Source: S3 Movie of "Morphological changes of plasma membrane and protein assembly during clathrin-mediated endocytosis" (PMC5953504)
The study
The authors combine a tip-scanning high-speed atomic force microscope (AFM) with a confocal laser scanning microscope, to image the surface shape of living COS-7 cells (monkey kidney, fibroblast-like) and fluorescent endocytic proteins in the same area.

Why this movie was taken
It is part of the description of proteins other than clathrin in untreated cells. Live cells express EGFP-fused clathrin light chain a (green) and mCherry-fused dynamin 2 (red), in serum-containing medium at 28 °C. Four labelled panels show the same area: EGFP-Clathrin top left, mCherry-Dynamin top right, overlay of the two fluorescence channels bottom left, AFM bottom right. The AFM panel is a grey-scale map of the cell surface (brighter is presumably higher). Fluorescent spots may also come from vesicles inside the cell or from the lower surface, which the AFM does not see. The AFM tip can occasionally skip along scan lines. Images every 10 s; each field 6.0 × 4.5 µm; no printed clock or scale bar.

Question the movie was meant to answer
Where and when does dynamin 2 signal appear and disappear, relative to clathrin signal and to changes in the shape of the cell surface?

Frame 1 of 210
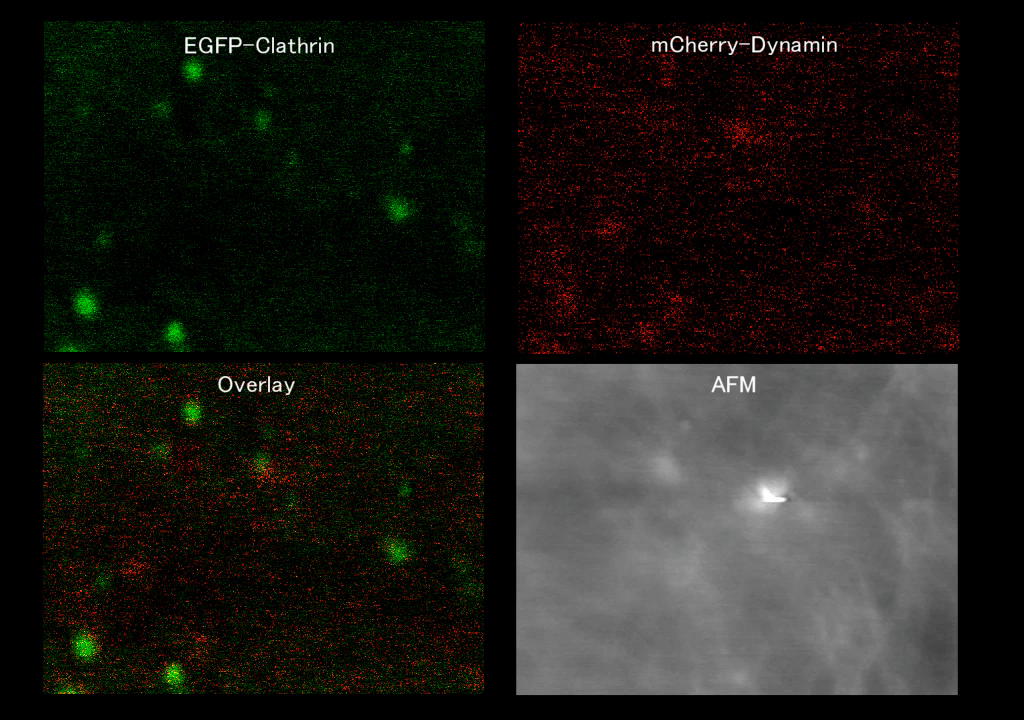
The plasma membrane of a living COS-7 cell is taking up cargo by clathrin-mediated endocytosis. Clathrin, recruited by adaptors, assembles a lattice on the inner face of the membrane as it bends into a pit. From other work, dynamin 2, a GTPase, often arrives weakly during pit growth and peaks as it assembles around the neck and helps cut it; the freed vesicle then loses its coat. The AFM feels only the exposed upper surface, so the experiment can ask whether dynamin comes and goes before, during or after that surface opens, swells or closes.

At the start, clathrin assemblies differ in content: four are strong and several weak, consistent with unsynchronised coats, although some may be internal vesicles or lower-surface structures. Dynamin 2 is mostly diffuse, with only faint patches barely above noise. One lies beside a moderate clathrin spot in the upper middle, and another near the strong spot at lower left, too weak to establish recruitment.

The upper membrane shows no clear opening at the strong clathrin spots. It carries one tall protrusion, close to a very faint clathrin spot and roughly half a micrometre from the upper-middle dynamin patch; its flat-edged peak may partly be tip skipping. Faint ridges on one side probably reflect underlying cortical filaments.

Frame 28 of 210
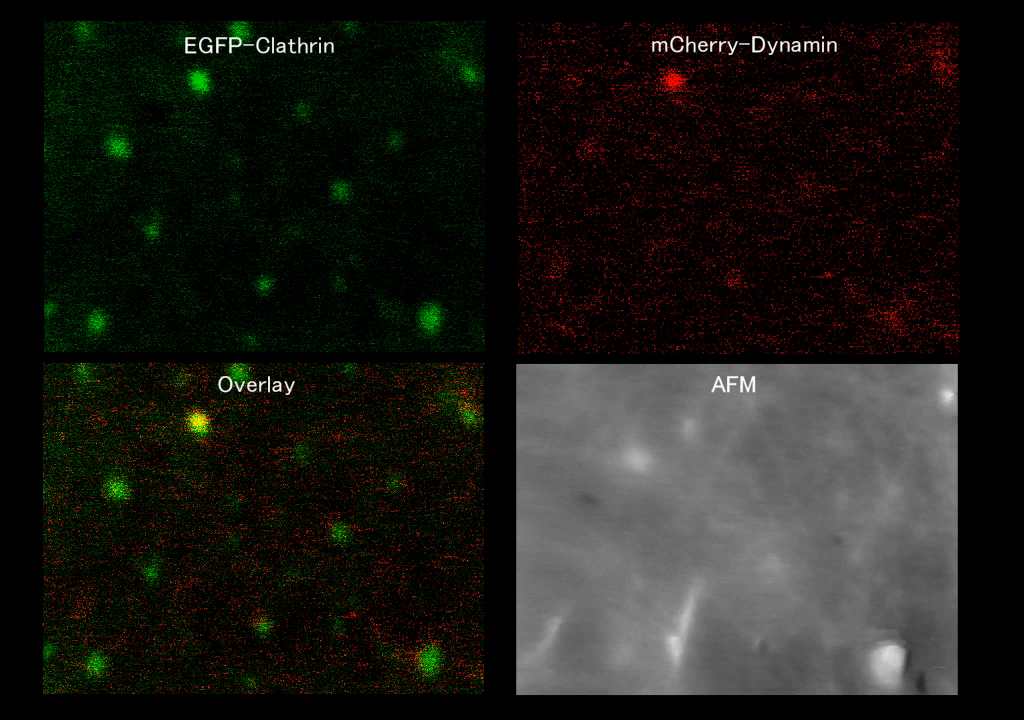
Dynamin 2 arrives as brief bursts at individual clathrin assemblies. Early on, it concentrated at the strong lower-left and right-hand clathrin spots. About 50 s later both dynamin signals were gone, clathrin had vanished at lower left, and only a weaker spot remained near the right-hand site. Dynamin recruitment followed by coat loss fits scission and uncoating, though the cut itself is not visible. Dynamin now overlaps strong clathrin near the top.

Several bursts, including this one, coincide with small, transient swellings of the upper membrane, mostly 0.2–0.5 µm to one side in the same direction. If that offset is misregistration, the membrane bulges while dynamin is present, probably pushed up by local actin. One larger dynamin patch had a broad swelling but no clear clathrin, suggesting a clathrin-independent role.

The tall protrusion travelled about 2 µm, narrowing from a curved fold to a ridge, while a neighbouring bump barely moved. It is therefore probably a migrating, actin-driven ruffle rather than part of a pit.

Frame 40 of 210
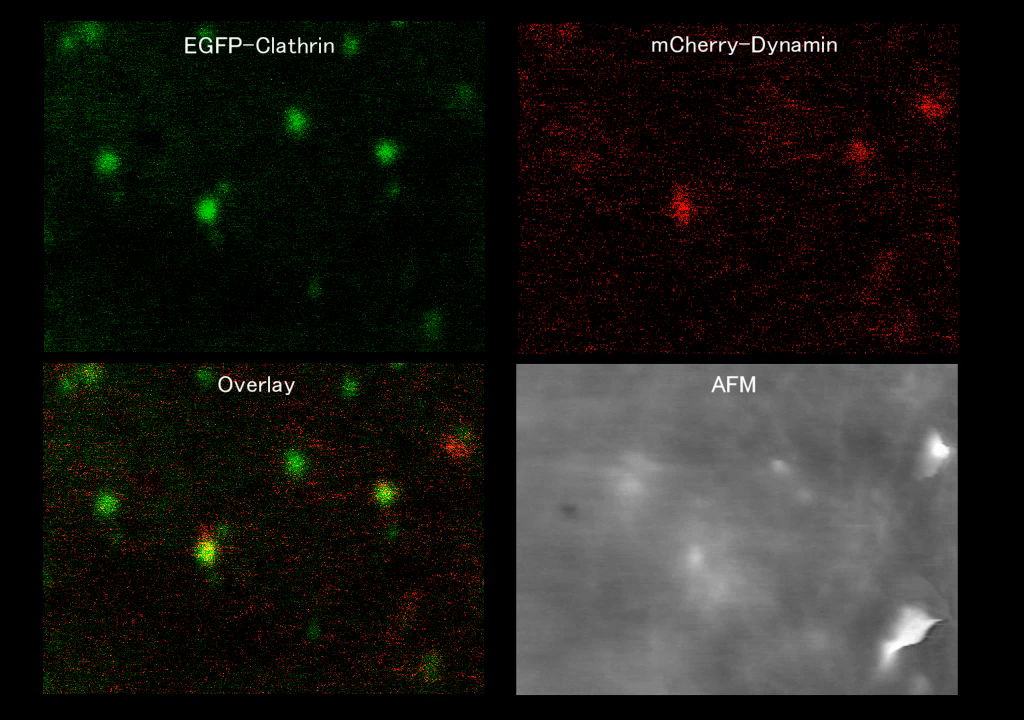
Dynamin 2 concentrates as a pit closes. In the upper-middle part of the membrane, a small opening appeared beside a persistent clathrin spot and stayed visible for about 40 s while dynamin was absent, then faint. The opening was gone once dynamin became strong, and a swelling replaced it as dynamin peaked. Dynamin has now gone, while clathrin and a weaker swelling remain. The swelling probably reflects actin helping the membrane close over the pit, but retained clathrin leaves scission uncertain.

Clathrin did not long outlast the stronger bursts: at the top and lower-right sites it dropped together with dynamin, within about 10 s. At the left-hand site an opening also gave way to a swelling during the burst, and clathrin halved within 20 s. It then regrew in the same place beside a fresh opening, so a new pit has probably started from the remnant.

A central assembly still holds dynamin after roughly 50 s, and its surface now bulges. Its offset matches that of the upper-middle opening, supporting misregistration; near the left edge the offset runs the other way, so the mismatch probably varies across the field. The migrating ruffle has flattened.

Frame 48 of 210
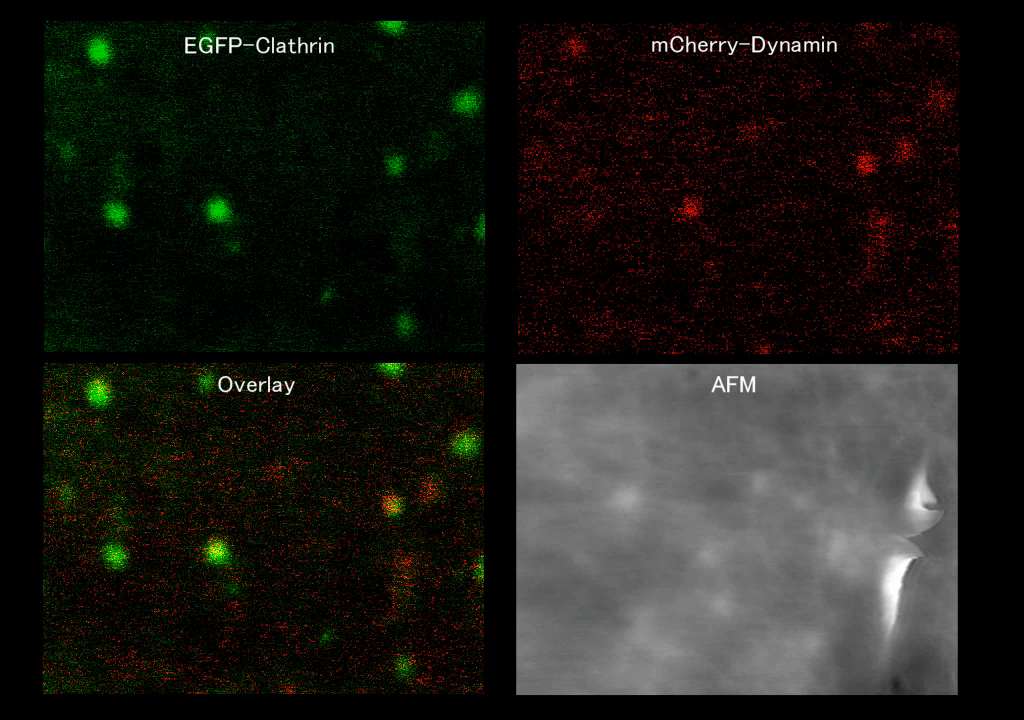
Dynamin 2 now appears in two settings: at closing clathrin pits and along tall, probably actin-rich ruffles. At the left-hand pit, the small opening disappeared while clathrin stayed strong. Dynamin flashed there about 10 s later, and clathrin largely vanished within another 20 s. That order fits a surface that seals before or as dynamin cuts, then uncoating, although scission itself is unseen.

The central assembly lost dynamin and most of its clathrin together, and its bulge subsided within about 30 s. A weaker coat immediately beside it survived, strengthened and has now recruited dynamin. On the right, a coat dropped sharply after its own burst; what remained at or next to that site has regrown and now carries dynamin too.

Dynamin patches that do not match strong clathrin instead follow the two tall protrusions on the right, with an offset like that seen at nearby pits. These protrusions lengthened and almost met, so they are probably ruffles; in other cells dynamin 2 is enriched in branched-actin lamellipodia (PMC3978067).

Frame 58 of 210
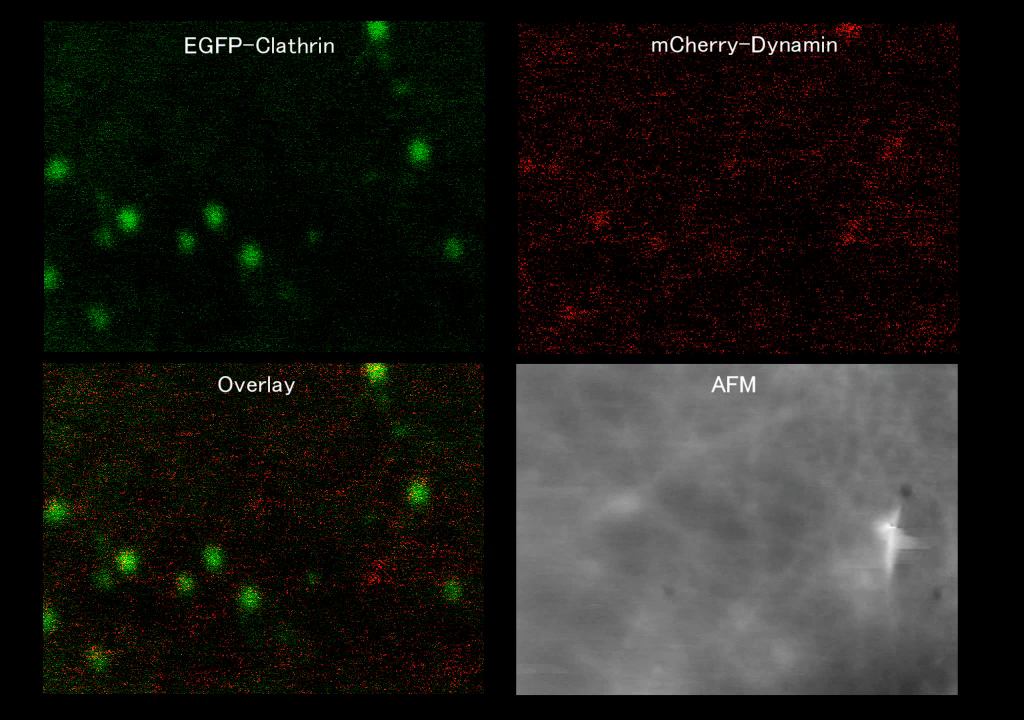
Clathrin coats are turning over, and three pits are now open to the outside at once. The central and right-hand coats that held dynamin 2 lost most of their clathrin within 20–50 s. At lower right, a coat flashed with dynamin and disappeared within about 30 s, again consistent with scission and uncoating. The top-left coat vanished within about 10 s of being strong, after only weak dynamin, so a strong visible burst does not precede every loss.

Three weaker coats have assembled around the old central site. One of these and two coats on the right each sit 0.15–0.2 µm to the same side of a small opening, strengthening the case for misregistration. These openings have lasted at least 30 s while their coats persisted, with dynamin faint or absent, so the pits probably have not reached their closing burst.

The upper ruffle has collapsed and the lower one has shortened; the diffuse dynamin beside them has weakened too, as expected if it was associated with ruffle actin.

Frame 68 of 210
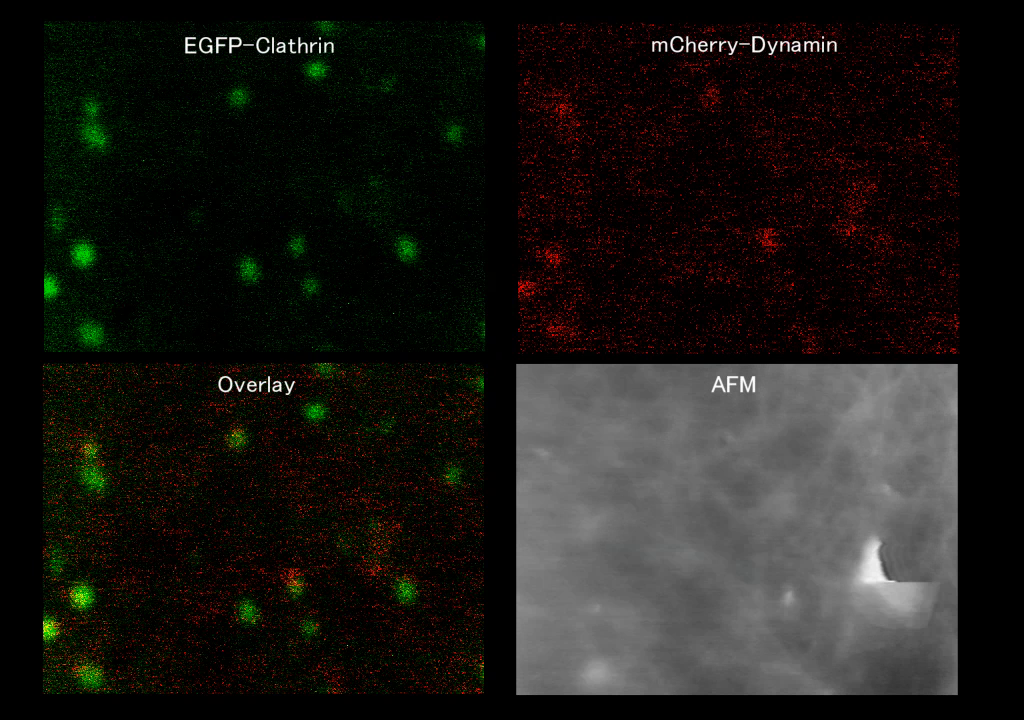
The three pits that were open closed almost together, which bears out the expectation that they were waiting for their dynamin 2 burst. Within about 20 s, each opening was replaced by a small swelling as dynamin peaked on its coat, with the same sideways offset as before. Clathrin was still present then, but was gone or nearly so about 30 s after the burst was seen. Two neighbouring central coats also flashed with dynamin and faded. Sealing or bulging around the time of dynamin assembly, followed by coat loss, fits scission and uncoating, with actin probably raising the membrane.

The upper right-hand swelling lingered roughly 30 s after its dynamin had gone, so the surface can relax more slowly than the coat disassembles.

New coats have meanwhile assembled, one from weak clathrin left at a central site, suggesting reuse of that spot. A neighbouring coat that matured without strong dynamin has now recruited it, with a fresh swelling. The right-hand ruffle has regrown, although tip skipping distorts its shape, and diffuse dynamin remains nearby.

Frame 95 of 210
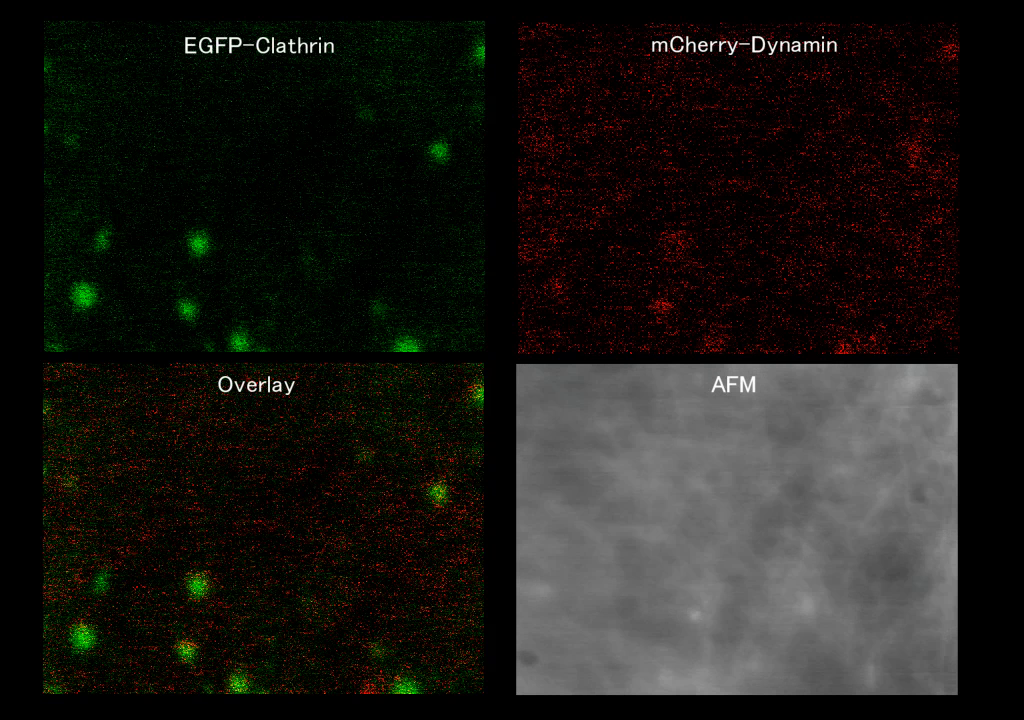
Clathrin pits are completing fresh cycles, and the ruffle is leaving separately. A burst first hit the strong top-left coat, which vanished about 20 s later. Dynamin 2 then peaked on several central coats with swellings beside them, one just as a long-lasting opening disappeared; all were largely lost within 20–40 s.

Three other pits stayed open with little dynamin for about 40 s to over a minute and a half. They closed one after another within 40 s, each opening giving way to a swelling as dynamin rose strongly. Clathrin then vanished at the two right-hand pits, while a remnant stayed at the lower-left one, repeating the order of opening, dynamin with closure, then uncoating.

Clathrin signal dimmed across the whole field after this, then every surviving spot brightened together, probably a focus change. The brighter lower-left coat is therefore likely the same remnant rather than new assembly. The right-hand coat, about a quarter of a micrometre from the closed pit, is probably new and already open with weak dynamin.

The ruffle shrank as it travelled about 1.5 µm out of view while coats barely moved, confirming migration rather than drift. Dynamin without matching clathrin accompanied it midway, supporting an actin-linked pool.

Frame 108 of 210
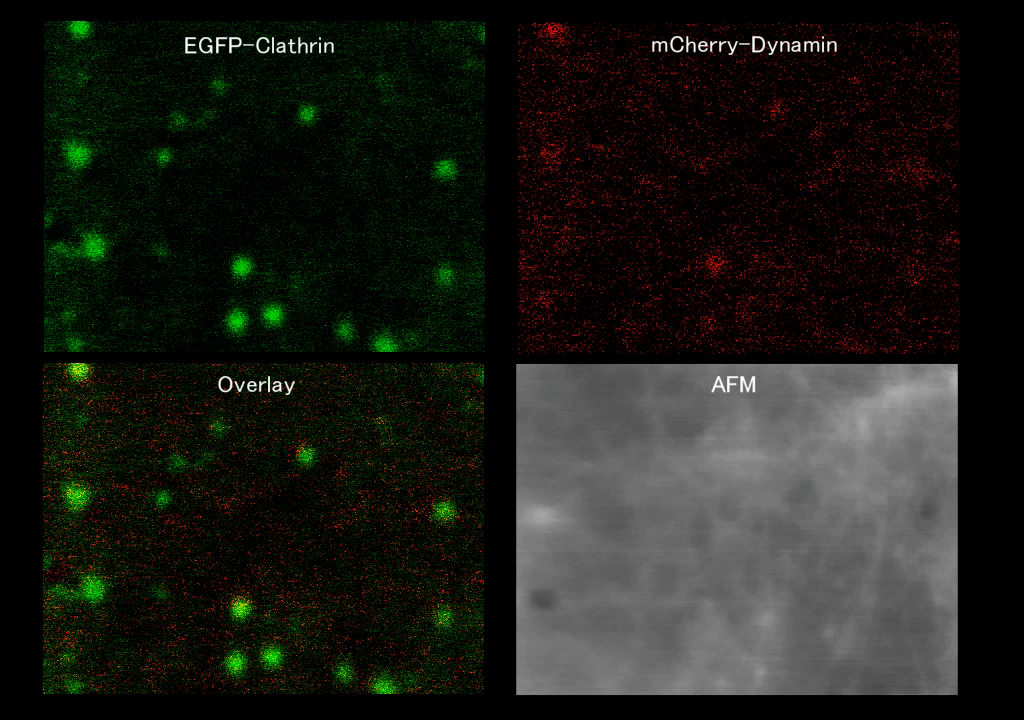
Clathrin coats are at different stages and more numerous, especially on the left and upper middle, so assembly has probably outpaced loss, although a rise in diffuse clathrin signal may exaggerate the increase. The lower-left coat behaved as before: its opening had gone when dynamin 2 peaked, and most of its clathrin was lost within another 20 s.

The right-hand pit stayed open for at least 60 s while dynamin fluctuated weakly, so faint dynamin alone does not close a pit; assembly into a scission-competent collar probably does. A small swelling then replaced the opening as dynamin rose modestly, clathrin dropped about 20 s later and appeared as two spots, and a stronger coat with an opening is now beside the old site, suggesting rapid reuse.

Among three new central coats, two showed openings. Dynamin rose on the lower two while one was still open, and neither opening is now clear, although clathrin remains strong. Dynamin now marks the upper one.

One upper-left swelling preceded a brief clathrin spot without clear dynamin, so swelling alone does not prove closure. A fresh ridge at upper right is probably another ruffle.

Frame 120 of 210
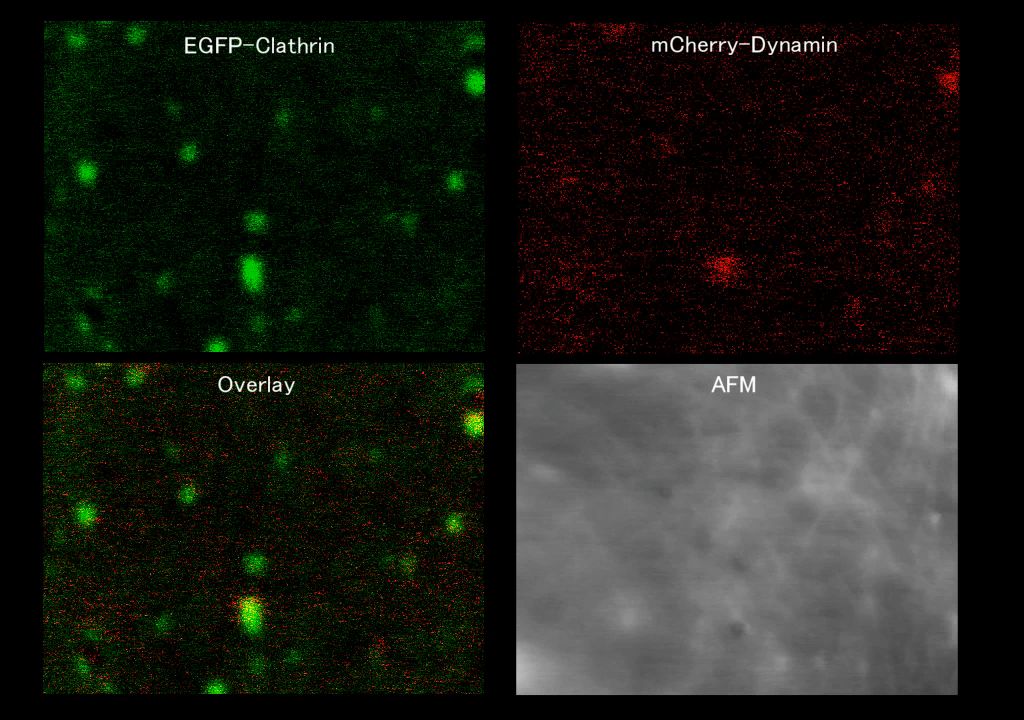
The crowded membrane cleared most of its older coats as new ones replaced them, and the top pit gives the fullest sequence so far. Its clathrin assembled over about 40 s, and an opening appeared and widened with little dynamin 2. The opening shrank as dynamin rose, and had given way to a slight swelling by the dynamin peak, while clathrin stayed strong. The coat was mostly gone within another 20 s. Dynamin therefore begins concentrating while the pit is still narrowing, peaks as or just after it seals, and uncoating follows.

The two right-hand pits and the lower-left one also closed around dynamin recruitment and then lost most or all of their clathrin. The left-hand swelling existed before its coat's strong burst and outlasted it, so not every swelling marks scission.

The lower two central coats vanished within 20 s. The upper one faded, then regrew into an elongated assembly, probably neighbouring coats too close to resolve. It now has strong dynamin beside a still-visible opening, so closure is probably near. Dynamin also marks the coat at the upper-right edge.

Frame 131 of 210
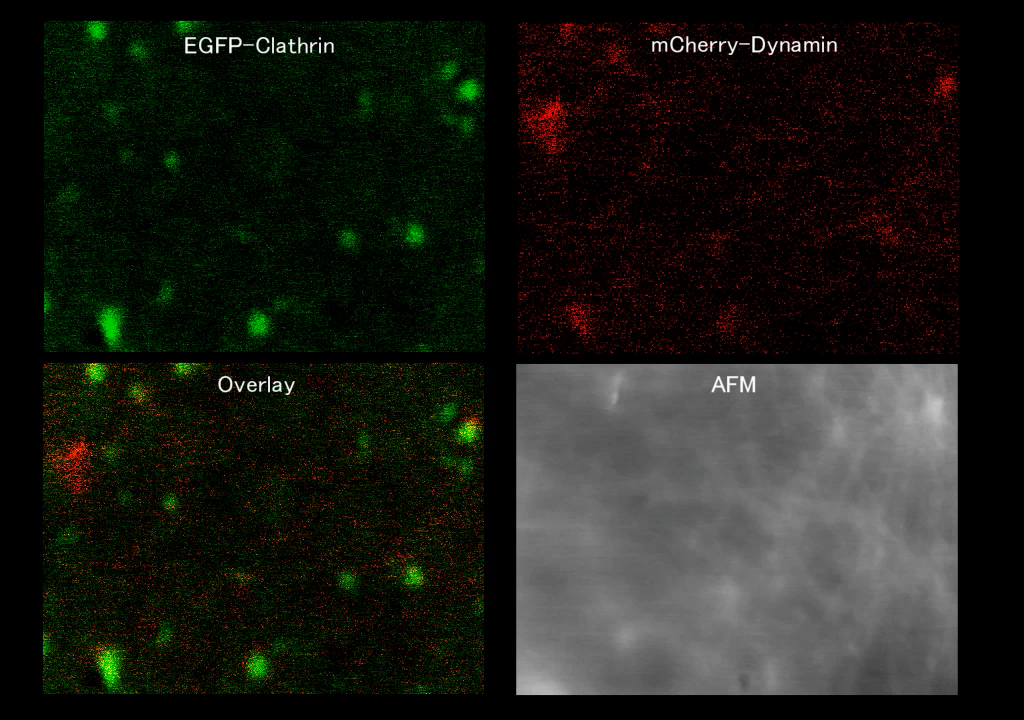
The pits are again finishing in order, and the central one shows it best. Its clathrin strengthened as its opening widened over about 50 s with little dynamin 2. Within the next 20 s a weak dynamin spot appeared and a swelling replaced the opening while the coat was still strong; the coat then faded sharply and was gone within 40 s. The elongated neighbour closed as predicted, losing its opening before its clathrin. At the upper-left pit, the opening disappeared as dynamin peaked, then clathrin dropped. Even modest visible dynamin can therefore accompany closure.

The left-hand coat also vanished within 30 s of its burst. The top coat faded after dynamin peaked, but its tall protrusion rose beforehand and persists, so it may be an independent ruffle.

New lower-left clathrin now carries dynamin, and the bottom-central coat has an opening with weak dynamin, probably nearing closure. A broad dynamin patch at far left has neither matching clathrin nor a clear protrusion: it may mark an internal or lower-surface structure.

